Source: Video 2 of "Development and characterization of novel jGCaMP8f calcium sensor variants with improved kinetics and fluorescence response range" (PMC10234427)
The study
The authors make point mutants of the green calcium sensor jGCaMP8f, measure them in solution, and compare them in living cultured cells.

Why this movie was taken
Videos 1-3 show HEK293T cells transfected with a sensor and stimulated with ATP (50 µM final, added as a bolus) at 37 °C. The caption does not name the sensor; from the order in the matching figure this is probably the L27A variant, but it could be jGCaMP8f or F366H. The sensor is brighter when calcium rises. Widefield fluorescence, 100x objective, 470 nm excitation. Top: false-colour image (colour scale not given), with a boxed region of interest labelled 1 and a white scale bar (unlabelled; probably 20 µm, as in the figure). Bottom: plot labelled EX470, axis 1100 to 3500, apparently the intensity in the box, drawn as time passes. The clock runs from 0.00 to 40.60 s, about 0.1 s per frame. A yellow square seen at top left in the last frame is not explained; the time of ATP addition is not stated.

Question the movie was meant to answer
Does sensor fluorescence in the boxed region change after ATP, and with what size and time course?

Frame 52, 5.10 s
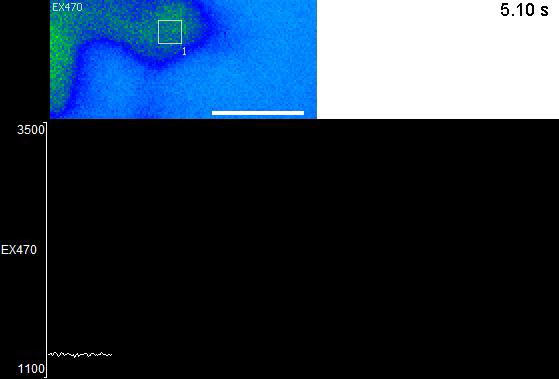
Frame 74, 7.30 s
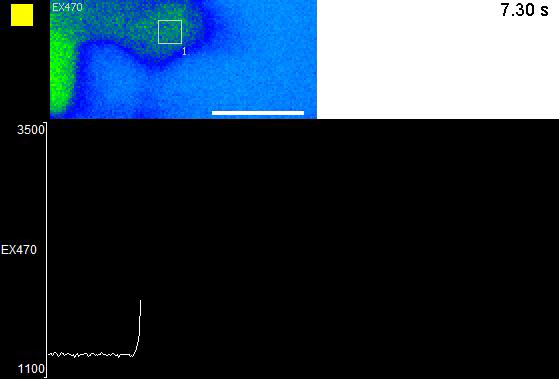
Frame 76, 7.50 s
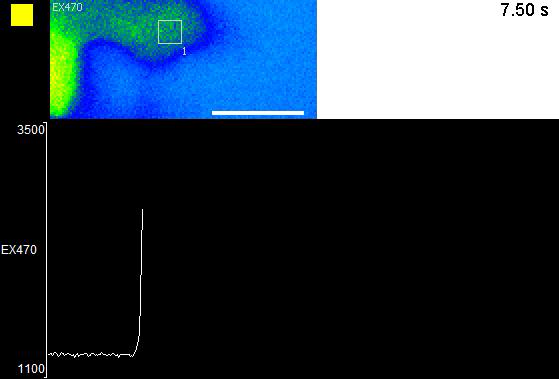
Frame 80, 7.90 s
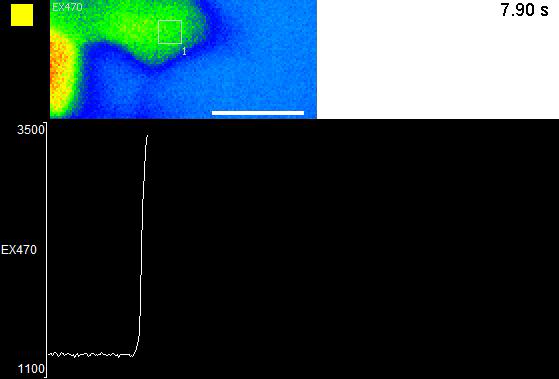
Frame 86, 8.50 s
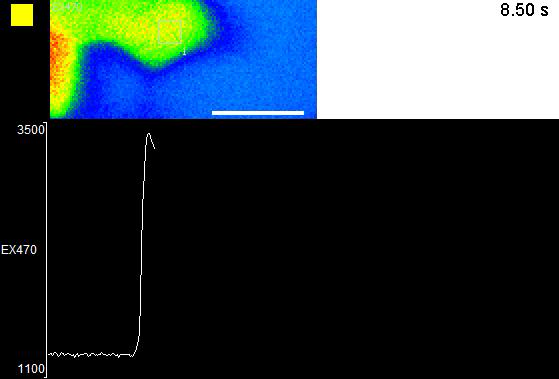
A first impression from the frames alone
The plotted 'region 1' response appears to belong to a different cell from the one in the drawn box. At 7.30 and 7.50 s the trace has risen to about 1800 and 2700 while the boxed part has barely moved, and the field-edge cell brightens in step with the trace. The trace has turned over by 8.1 s, but the boxed part goes on brightening to about 9.0 s. In the companion movies, according to the notes, box and trace agree within about 0.1 s. Inference: the region's coordinates were displaced, for example by cropping, so the published kinetics would describe a neighbouring cell. This affects any rise or decay time taken from the plot for a sensor comparison.

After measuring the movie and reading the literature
Published trace comes from outside its drawn box
In one of three calcium-sensor movies from this paper, the response curve labelled "region 1" was measured in a cell body at the left edge of the picture and not under the drawn box, and the printed figure probably repeats the mislabel.

What could not be tested comes first: no raw stack or region file is available, so why box and plot disagree is unknown, and the printed figure could only be read by eye.

ATP makes two touching bodies of HEK293T cytoplasm brighten in Video 2, one cut off by the left edge and a lobe carrying box 1. The edge body rises first (half-rise 7.40 s, peak 7.9 s); the boxed lobe follows 0.6 s later (8.04 s, peak 9.1 s). The plotted curve (7.42 s, 8.0 s) keeps time with the edge body. The first reader saw this correctly.

The box cannot be rescued by display effects. Its colour against the plot is a wide loop, where Videos 1 and 3 give nearly a line (8). Of a 2047-count response the box misses the plot by 229 counts SD, the edge region by 21, and the box at its best time shift by 66 (17). Plot and edge region are not perfectly identical, since colour only approximates counts (17, 21).

The decisive test ignores the response. A region's mean carries its own frame-to-frame noise, so the noise in the plot marks its source. In the controls it peaks 2 and 5 pixels from the box centres (2 of 2). In Video 2 it peaks 116 pixels away, inside the edge body: r = 0.66, box at most 0.10, shifted nulls at most 0.39 (29, 30). So 1 of 3 movies is mislabelled.

Are they two cells? Half-rise jumps by about 0.4 s at the border, and the lobe starts at its own focus with later areas on both sides (30). That favours two cells, about 85 %, but no membrane is marked.

The source paper does not report it. Figure 8A(ii) draws the ROI on the same lobe; its montage frame 3 shows the lobe at rest and the edge body bright (12, 13). The figure's trough and second hump resemble the edge body, not the lobe (12, 21), although its peak, 1.39, is a little below what I compute from the movie. The figure probably repeats the error.

The stakes are small. On an unchecked calibration the boxed lobe would have a decay half-time of 3.4 s instead of 3.6 s, so this cell does not threaten faster decay for L27A; 10-90 % rise would be 0.94 instead of 0.47 s (17). It is one example beside about six L27A points in Figure 8C (32). Different timing in neighbouring cells is expected, and the paper says cells vary (25); PMC4580325 shows varied ATP responses in HEK293 cells (24). What is new is a correction to the record.

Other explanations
1. Image display lag: edge body in the same images needs no lag; no shift of the box reaches below 66 against 21 (17). <1 %.
2. Non-linear or saturating colours: a fixed monotone map cannot give the wide loop of box against plot; Videos 1 and 3 are nearly single lines (8). <1 %.
3. Mean of whole frame or all cells: residuals 200 and 184 (28). <1 %.
4. Region outside the movie field that merely behaves alike: would not share pixel noise with the edge body (29, 30). About 2 %; the region may still reach over the left border.
5. Box and source are two parts of one cell: half-rise map argues against it (30) but cannot exclude it. About 15 %. It would change 'different cell' and leave the box/plot mismatch.
6. Plot tip misread: the same reading recovers the boxes in 2 of 2 controls (30). <1 %.

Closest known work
PMC10234427 (source, opened): nearest; prints the same box and curve, and the montage shows the discrepancy, but it is not stated. New: that the curve is not from the box. PMC4580325 (opened): HEK293 responses to ATP are transient, sustained or oscillating according to cell density; same biology of variable responses, nothing on region labelling. PMC5138832 (not opened, abstract in 27): earlier fast GCaMPs. Searches for a corrigendum or ROI-misplacement reports (19, 20, 26) found nothing relevant; they cover titles and abstracts of open papers only.

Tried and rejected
Tip reading fails in the first frames (a check gave a peak at frame 1 for Videos 1 and 3); masked from 17 on. A check lost its printout to warnings; repeated as 17. Residual maps find only the left border in Video 2 and localise poorly in the controls (17), so they were replaced by frame-noise correlation (28, 29, 30). Zero-lag noise maps gave weaker controls; averaging lags 0 and -1 (plot and image differ by up to one frame) sharpened all three (30). Exact digitisation of Figure 8 was impossible: no figure file in the sandbox (21). Effect on Table 2 not testable: no per-cell source data.

